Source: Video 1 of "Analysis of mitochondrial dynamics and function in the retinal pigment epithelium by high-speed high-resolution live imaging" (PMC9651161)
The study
The authors use fast spinning disk confocal microscopy with a super-resolution module (about 120–140 nm in x-y) to film mitochondria in living retinal pigment epithelium (RPE), in primary pig cell cultures and in freshly dissected mouse tissue, and examine how culture and imaging conditions affect what can be seen.

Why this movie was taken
It is part of a comparison of acquisition speeds; a companion movie samples at about 15 s intervals. It shows a primary, polarized RPE monolayer with no experimental treatment described, at 37°C. Mitochondria are labelled with the dye Mitotracker Deep Red (red), whose mitochondrial localization depends partly on membrane potential. Single panel, one channel, high magnification; frames about 2 s apart, clock printed from 0 to 119 s. Scale bar 1 µm. Whether each frame is a single plane or a projection is not stated.

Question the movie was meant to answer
What movements and changes in shape or connection, if any, can be followed in RPE mitochondria over two minutes at this frame interval, and does the signal stay steady?

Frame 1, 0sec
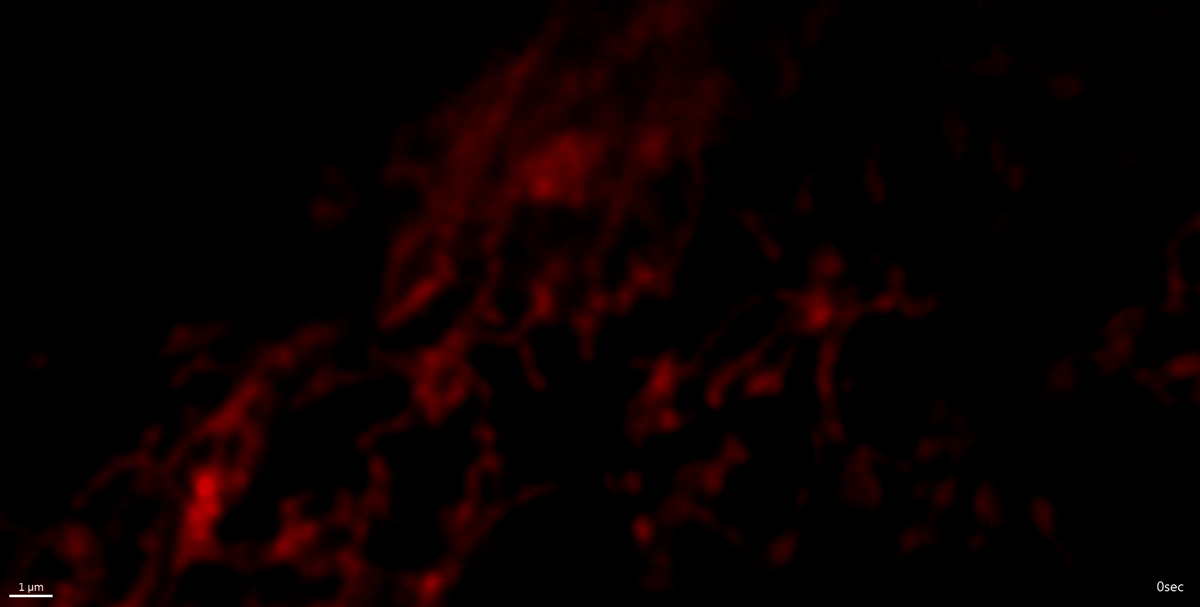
The retinal pigment epithelium supports the photoreceptors by taking up their shed tips, recycling visual pigment and moving nutrients and ions between blood and retina, work that demands a large, dependable mitochondrial output. In other cells, mitochondria are carried along microtubules by kinesin and dynein, joined by mitofusins and OPA1, and divided by DRP1, often where ER tubules wrap them. Sampling every 2 s should catch brief contacts or breaks that a 15 s interval could miss.

At the start, these polarized cells hold a mixed mitochondrial population. In one dense region, long tubules run roughly parallel, probably along shared cytoskeletal tracks; beside it, mitochondria form branched, looped meshes around unlabelled spaces, which may hold pigment granules, other organelles or part of a nucleus. Elsewhere lie short rods and spots that look separate, though some could be tubules dipping out of the focal plane. The well-retained Mitotracker suggests that most of these mitochondria were polarized when they took up the dye. The brightest knots could be more strongly polarized, but stacked or thicker mitochondria would look the same. One frame cannot separate true junctions from crossings: joined tubules should move together, while crossing ones should slide apart.

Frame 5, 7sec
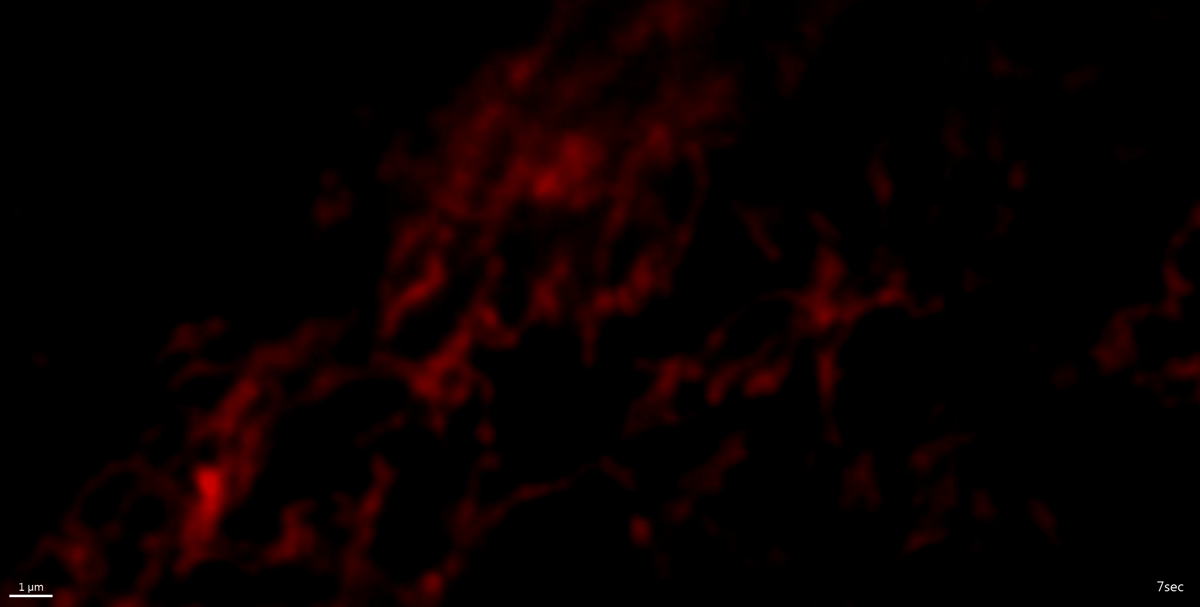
Over seven seconds the network keeps its overall layout while thin tubules at its edges remodel quickly. From the lower mesh, a mitochondrial process already more than 1 µm long faces a small mitochondrion across about 1 µm of unlabelled cytoplasm. Between 2 and 5 s the gap closes: the small mitochondrion points a short tip back by 4 s, and by 5 s a thin thread runs unbroken between the two, still there at 7 s. Closing at roughly 0.3 µm/s, shared between both sides, fits motor-driven pulling along a microtubule. In other cells, KIF5B rapidly extends and retracts such thin tubules, mostly from ER contact sites [PMC7478960]. A continuous thread is not yet fusion, which would require lasting joint movement or shared contents.

Nearby, a forked side branch about 1 µm long shortens after 2 s and is gone by 5 s, leaving a short stub that later curves against the mesh. It probably recoiled after losing its attachment, though tilting out of focus is possible. The slender link below the mesh fades and separates at its ends, a possible division.

The star-shaped cluster largely holds together, so some of its arms may be truly joined. Mitotracker remains broadly steady, giving no sign of widespread depolarization.

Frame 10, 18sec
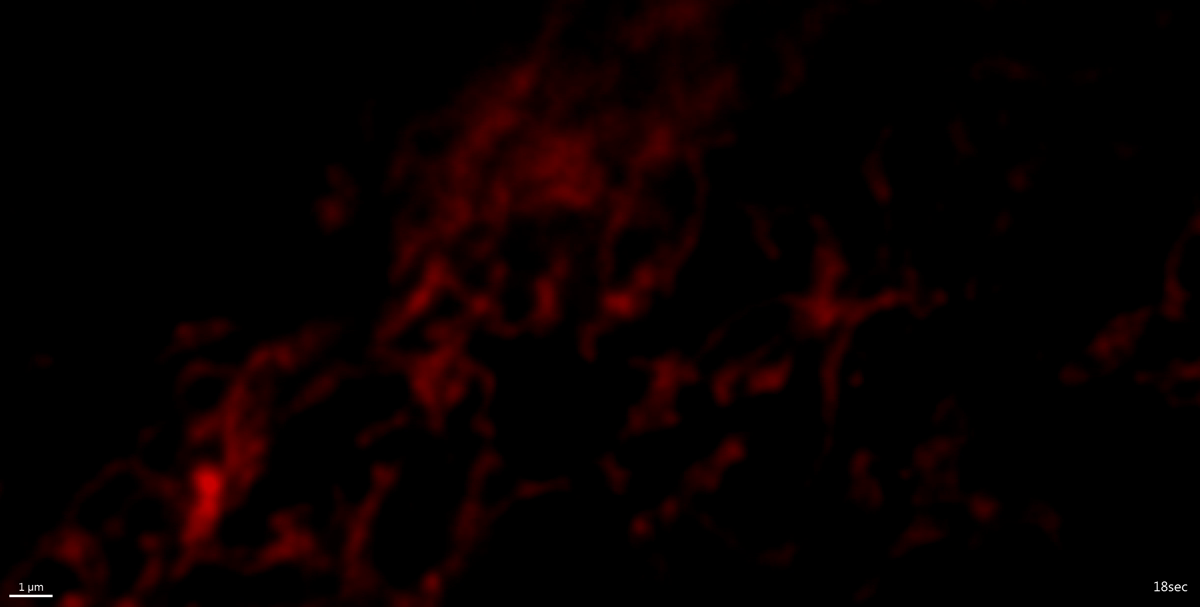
The mitochondria are testing contacts here, and most of these do not last. The thread that had joined the fine process to the small mitochondrion breaks by 9 s, reopening a gap of roughly 0.3–0.6 µm. The process then stays about the same length while the mitochondrion on the far side holds its place. This argues against stable fusion: a docked pair should have stayed joined or moved together. The motor pulling it probably let go, or its tether failed, although in other cells true fusions can also be undone within a minute [PMC3359327].

A more durable contact forms in the mesh. Between 9 and 12 s, a short rod bends its end toward a neighbouring tubule, enclosing an unlabelled space, and by 16–18 s the limb rising from the ring-like mitochondrion below hooks its tip into this loop. Fusion could build such a loop, but overlap could too.

The star-shaped cluster keeps its core as its lower arm curves and lengthens, strengthening the case for joined arms. The central dense patch becomes dimmer and more diffuse, but the brightest mitochondria elsewhere stay bright, so local rearrangement or defocus is likelier than general depolarization.

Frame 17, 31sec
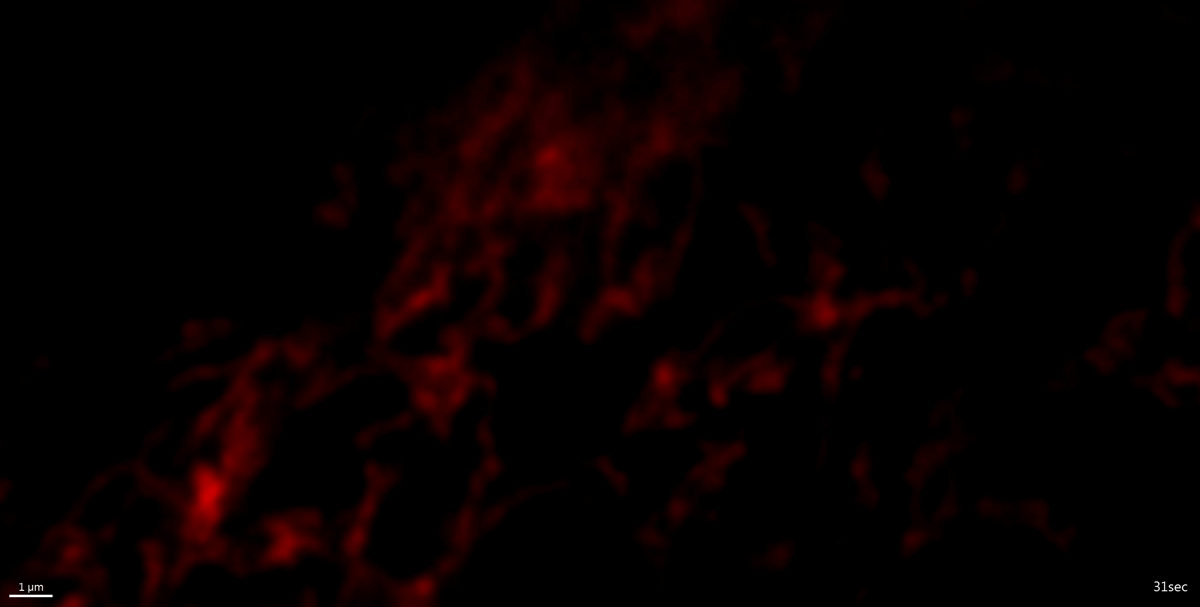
The mesh is exchanging local connections while its framework stays in place. At 18–19 s, a bright tubule bends over to meet the neighbouring U-shaped mitochondrion; by 21–23 s that limb is gone and a clear gap separates them. By 29 s a new bridge crosses part of the gap, and it is still there at 31 s. Such switching fits motors and tethers pulling flexible tubules into contact and apart. DRP1-driven division followed by fusion is possible, but overlapping tubules could look the same. Nearby, a hooked tubule end draws in and straightens.

A small ring at the mesh's lower edge, open earlier, becomes a compact knot whose opening is shallow from about 21 s and faint but still present at 31 s, so it has probably tightened or tilted rather than closed. The star-shaped cluster keeps its core, but its lower arm shortens mainly after 27 s, by retraction or by leaving focus. The fine process still has not bridged its gap.

The central patch regains a brighter spot at 29–31 s, while its average signal stays about a fifth below the start, much like the whole field. This supports local rearrangement or defocus plus a general slow fading, not depolarization confined to that patch.

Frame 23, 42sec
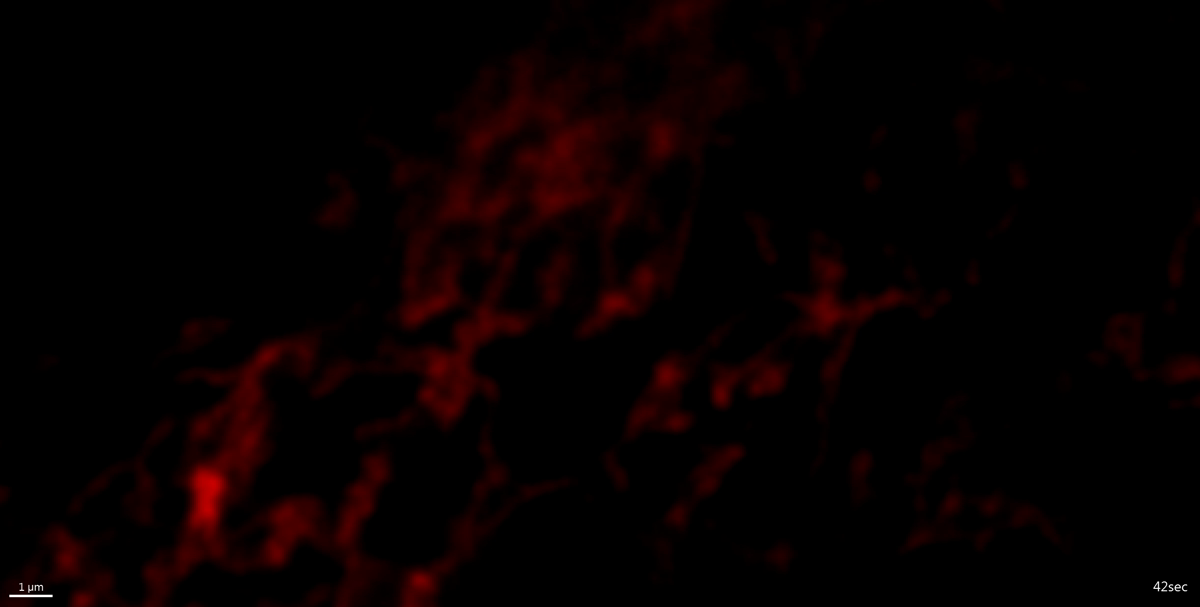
The mesh is trading one link for another. The tubule at its upper edge reaches the lower strand at 31 s, but from about 34 s its tip draws back, and by 40–42 s it is a short rod separated from that strand by a clear gap. Meanwhile, from about 38 s, a stout bridge becomes distinct between the knotted junction and the dense region. Stepwise withdrawal at a free end suggests lost adhesion or changing motor tension; a completed fission or fusion cannot be shown without seeing contents separate or mix.

Below the junction, a smooth rod becomes lumpy by 38–42 s without visibly dividing. Such beading could reflect local constrictions, perhaps by ER or DRP1, or bending through focus.

The star-shaped cluster extends its lower arm again as a thin thread by 40–42 s. With its core unmoved, this supports an anchored mitochondrion with a flexible arm, though refocusing could contribute. The fine process still has not bridged its gap. Mitotracker in the brightest mitochondrion persists, giving no sign of sudden depolarization.

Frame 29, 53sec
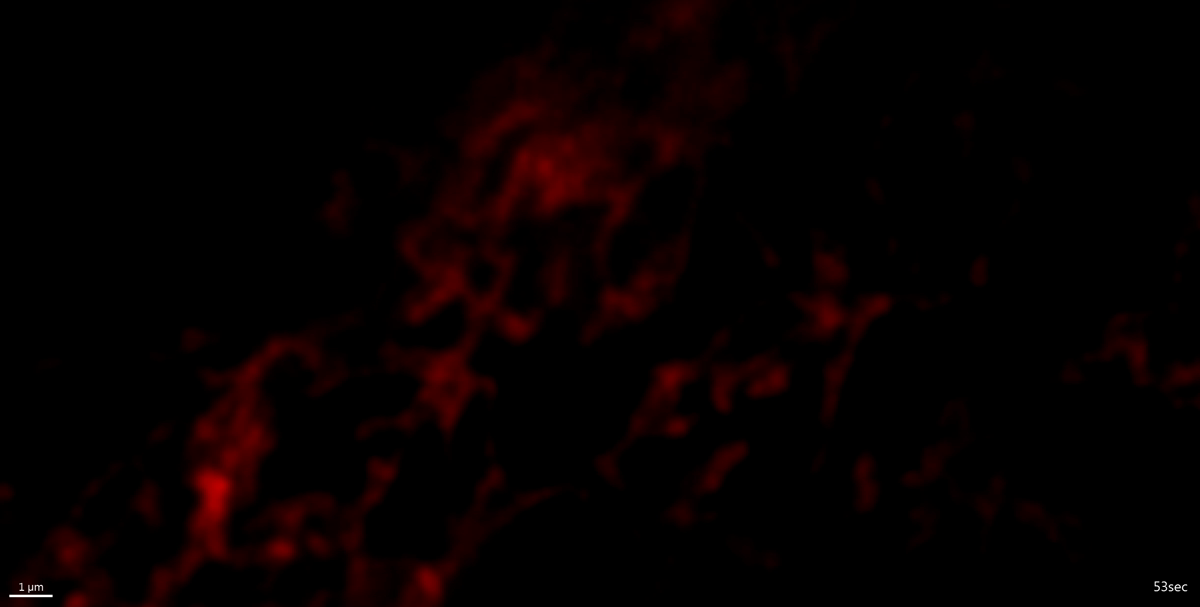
Contacts are being reassigned between neighbouring mitochondria. The small mitochondrion across the fine process's gap acquires a thin link to the clustered mitochondrion above it, faint from about 43 s, clearer at 47 s and present at 53 s. A pulled-out tubule meeting a neighbour would explain this, with fusion unproven. At the same moment the fine process bridges its gap for a second time: at 47 s a thin thread runs unbroken to the small mitochondrion, and by 49–51 s it has parted again. For about one frame the small mitochondrion is therefore tied on both sides. Repeated contact along the same route suggests that a shared track or tether guides the process, and its brevity again argues against stable fusion.

The star-shaped cluster changes my earlier reading: its right arm shortens while its lower arm thickens and loses its threadlike tip, and by 53 s the two look like one bent tubule only weakly linked to the core. Some arms may therefore belong to a separate mitochondrion touching or overlapping the core.

The beaded rod thins along its lower part, leaving a knob on a slender stalk, possibly as its contents shift or its lower part tilts out of focus; division is not evident. The stout bridge persists but narrows. Total Mitotracker signal is now about 30% below the start, with faint peripheral mitochondria affected most visibly, while the brightest stay well labelled. Bleaching or defocus is likelier than general depolarization.

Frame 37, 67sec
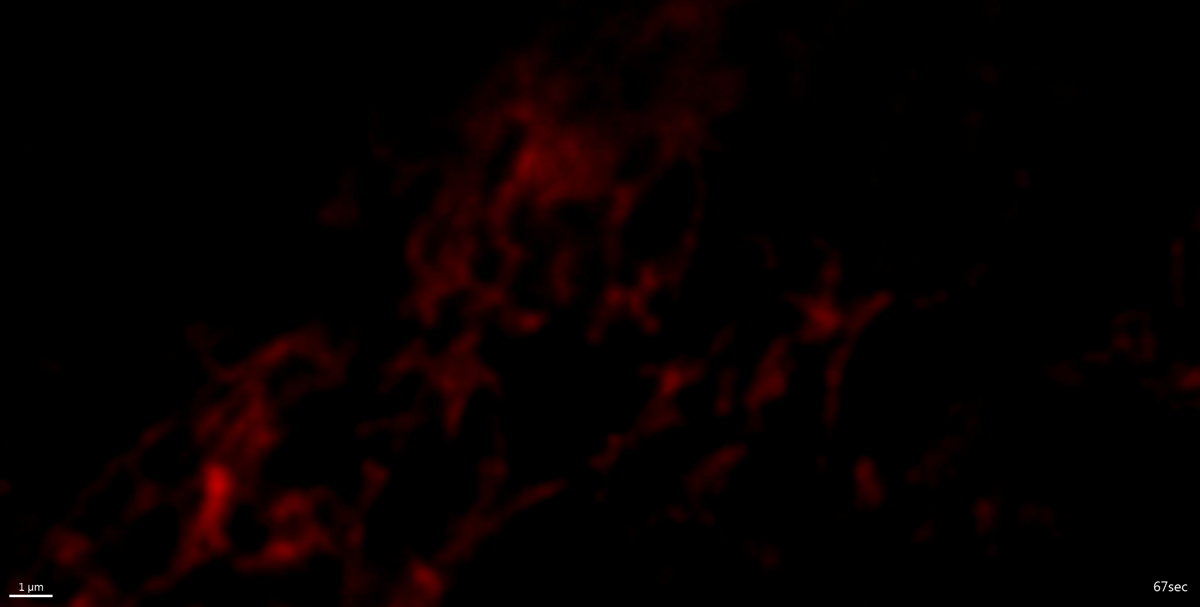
The mitochondrial mesh nearly loses its main bridge here, while smaller contacts break and re-form. The stout link between the knotted junction and the dense region narrows through about 62 s, and at 64–67 s only a dim neck is left, with a short stub pointing back across it. Such thinning fits constriction before division, possibly by DRP1, but two touching tubules pulled apart would look alike, and the remaining signal means separation is not complete. The junction's side arm, tied to the arched tubule beside it by a thin strand until 56 s, lets go by 58 s. Left with fewer attachments, the junction takes on a tapered, star-like outline, probably under tension.

The fine process almost touches its small target again at 56 s, then parts. The clustered mitochondrion's link to that same target is gone at 58–60 s but is restored from 62 s as the small mitochondrion stretches toward it, so the link at 53 s was probably not stable fusion, although a thin tether could have left focus. The bent tubule beside the star-shaped core keeps its shape, supporting its identity as a separate mitochondrion. Mitotracker is about a third below its starting level, yet the brightest mitochondrion stays well labelled, arguing against abrupt depolarization.

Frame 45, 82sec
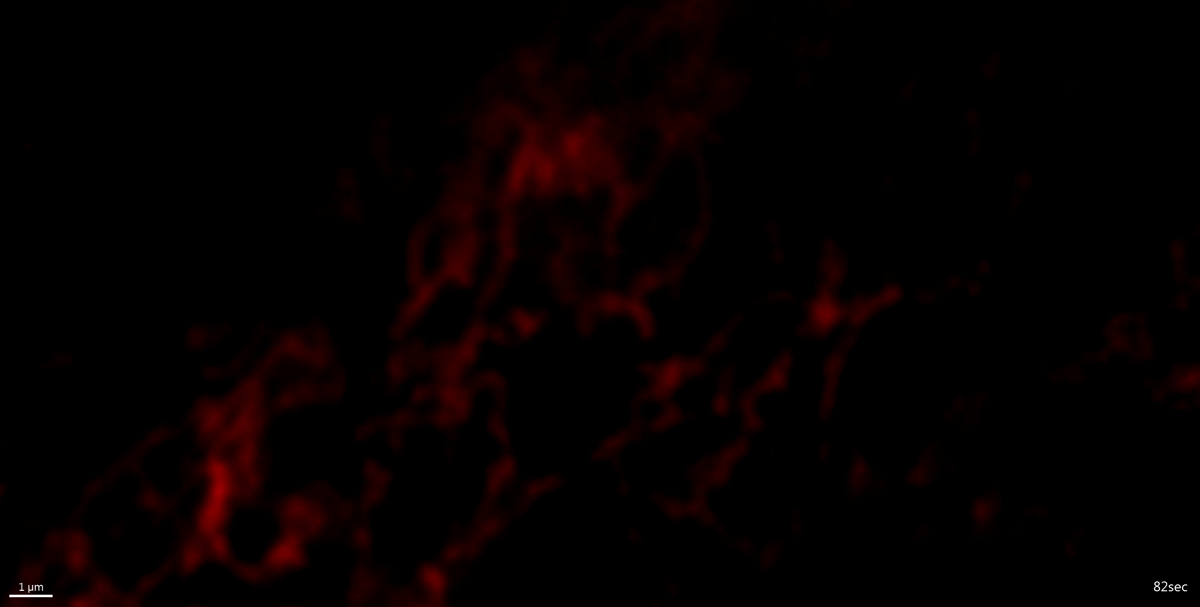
The mesh re-forms and weakens its link to the dense region within seconds. At 69–71 s the dim neck above the knotted junction fills in as a continuous strand; from 73 s it thins, and by 78 s the junction's stub stands almost alone. The stub then touches a slender descending tubule at 80–82 s, a fainter contact than the strand at 71 s, while another limb of the dense region straightens, thins and reaches toward the mesh. Such rapid reversal makes contact and release a better explanation for the earlier thinning than lasting division, although fission followed by fusion remains possible. The junction's side arm arches downward to reach the tubule below from about 80 s, and its pointed lower tip becomes blunt, probably as tension is redistributed.

Farther across, a stout mitochondrion narrows and elongates from about 73 s. Its lower end reaches the rod beneath at 75 s, looks cut off from the upper part at 77–78 s, and is back in a nearly continuous chain at 80–82 s. A waist dipping out of focus or brief separation could explain that gap. Pulling along a shared track could align and stretch them; joint movement is still needed to support fusion. The fine process remains short of its target. The star-shaped core persists. Mitotracker is now about 40% below the start, but the fall is gradual and gives no sign of abrupt depolarization.

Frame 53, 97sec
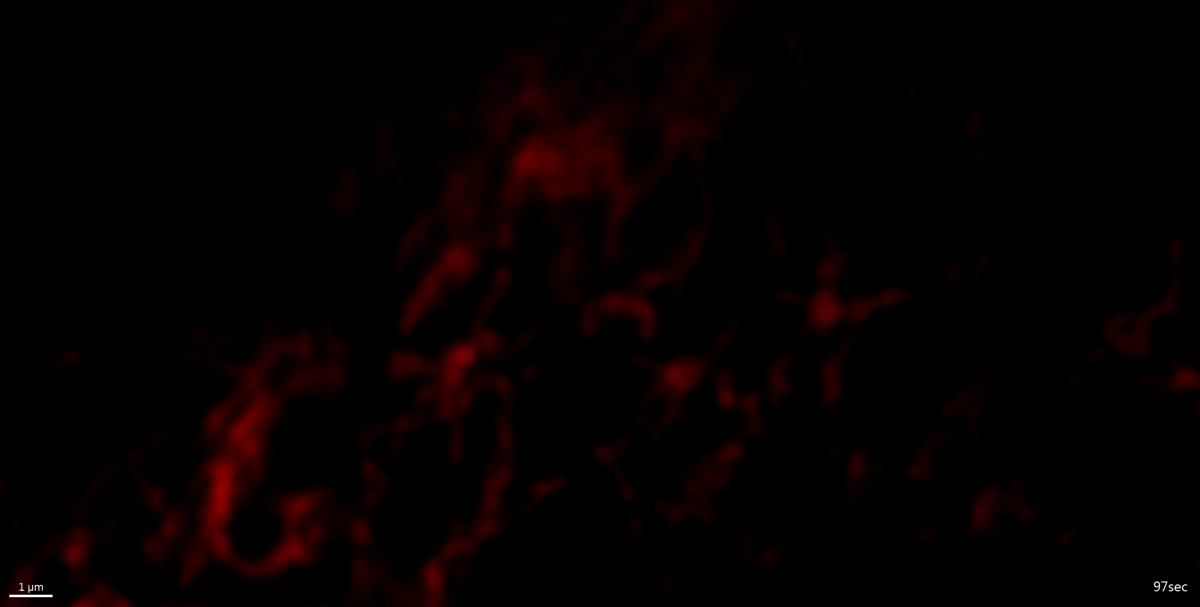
Mitochondria exchange partners here, and one new contact holds. The chain seen at 82 s is not simply broken: its neck is thinnest at 84–86 s, then its middle piece meets a short rod beside it at 86 s and stays against it through 97 s, so the pieces form a zigzag while the lower end still reaches or nearly reaches the rod beneath. A contact lasting more than ten seconds is a better candidate for docking or fusion than earlier touches, although overlap is not excluded. The clustered mitochondrion's thread to its small neighbour thins from 84 s and is gone by 95 s, as its own two lower arms curve around a small unlabelled space.

At the knotted junction, a small neighbour curves in by 89–91 s, bridging the junction and the descending tubule. At 97 s its bright body is replaced by a slender arm and a separate bead, through division or a quick tilt out of focus. The junction itself compacts, and a narrow process, about 1 µm long, becomes distinct beneath it, probably motor-drawn though refocusing could reveal it.

Beside the star-shaped core, the bent tubule's two limbs narrow where they join after 91 s and separate at 95 s, with only a faint thread back at 97 s. The upper limb stays against the core, so my view of one independent tubule looks weaker. Division or separation of overlapping mitochondria could explain this. The fine process remains unbridged, and bright Mitotracker persists without sudden depolarization.

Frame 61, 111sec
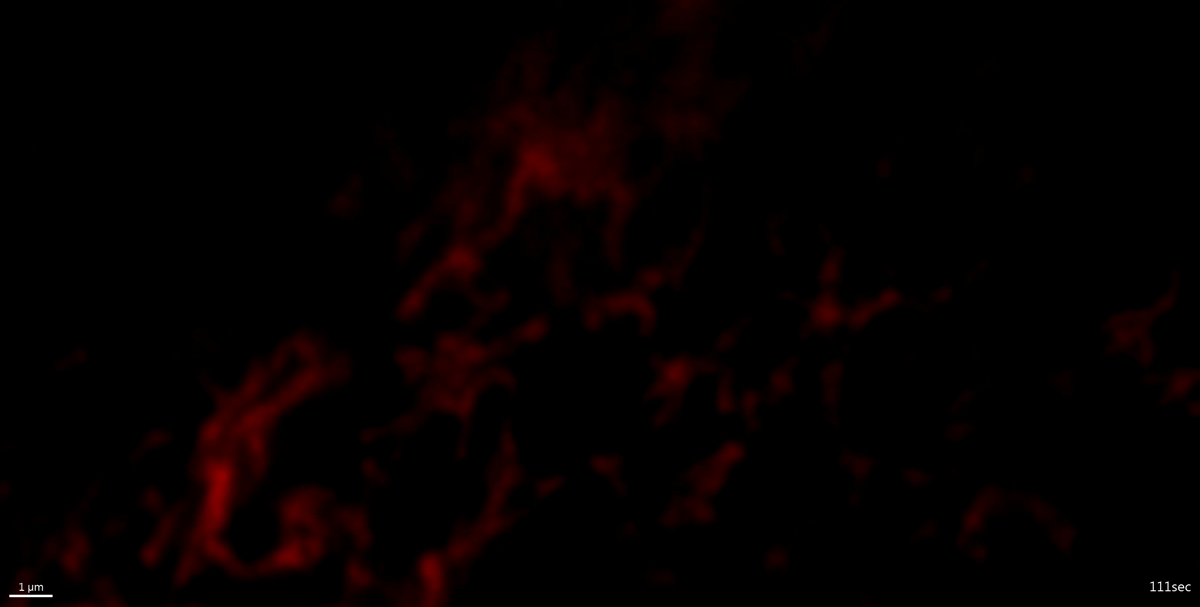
The mitochondria around the knotted junction are adding partners rather than simply swapping them. The descending tubule keeps a thin, fluctuating contact with the junction, weakest at about 104 s, and from 106 s also gains a strand to the stout rod above, so by 111 s it links both. The junction's slender sideways limb becomes thick at its tip because the small bead beside it comes into contact at 104–106 s; the two then look like one limb pointing toward the arched mitochondrion but stopping short. Docking, fusion or overlap could all do this. As the junction's bright core loosens into a dimmer mesh, material may be moving into the limb, though unstacking would look the same. Its side arm parts from the tubule below after about 100 s.

At the periphery, a compact mitochondrion lengthens and lines up with two fainter neighbours into a thin arch, about 2 µm wide by 102 s and nearly 3 µm by 108–111 s, probably by aligning along a track or turning into focus. The star-shaped core stays put, and the signal where its upper limb meets it dips, recovers and dips again, so this neck says little about whether they are joined. The fine process remains unbridged. Mitotracker has fallen to a little over half its starting level, while the brightest bundle stays labelled and its tubules separate into parallel strands.

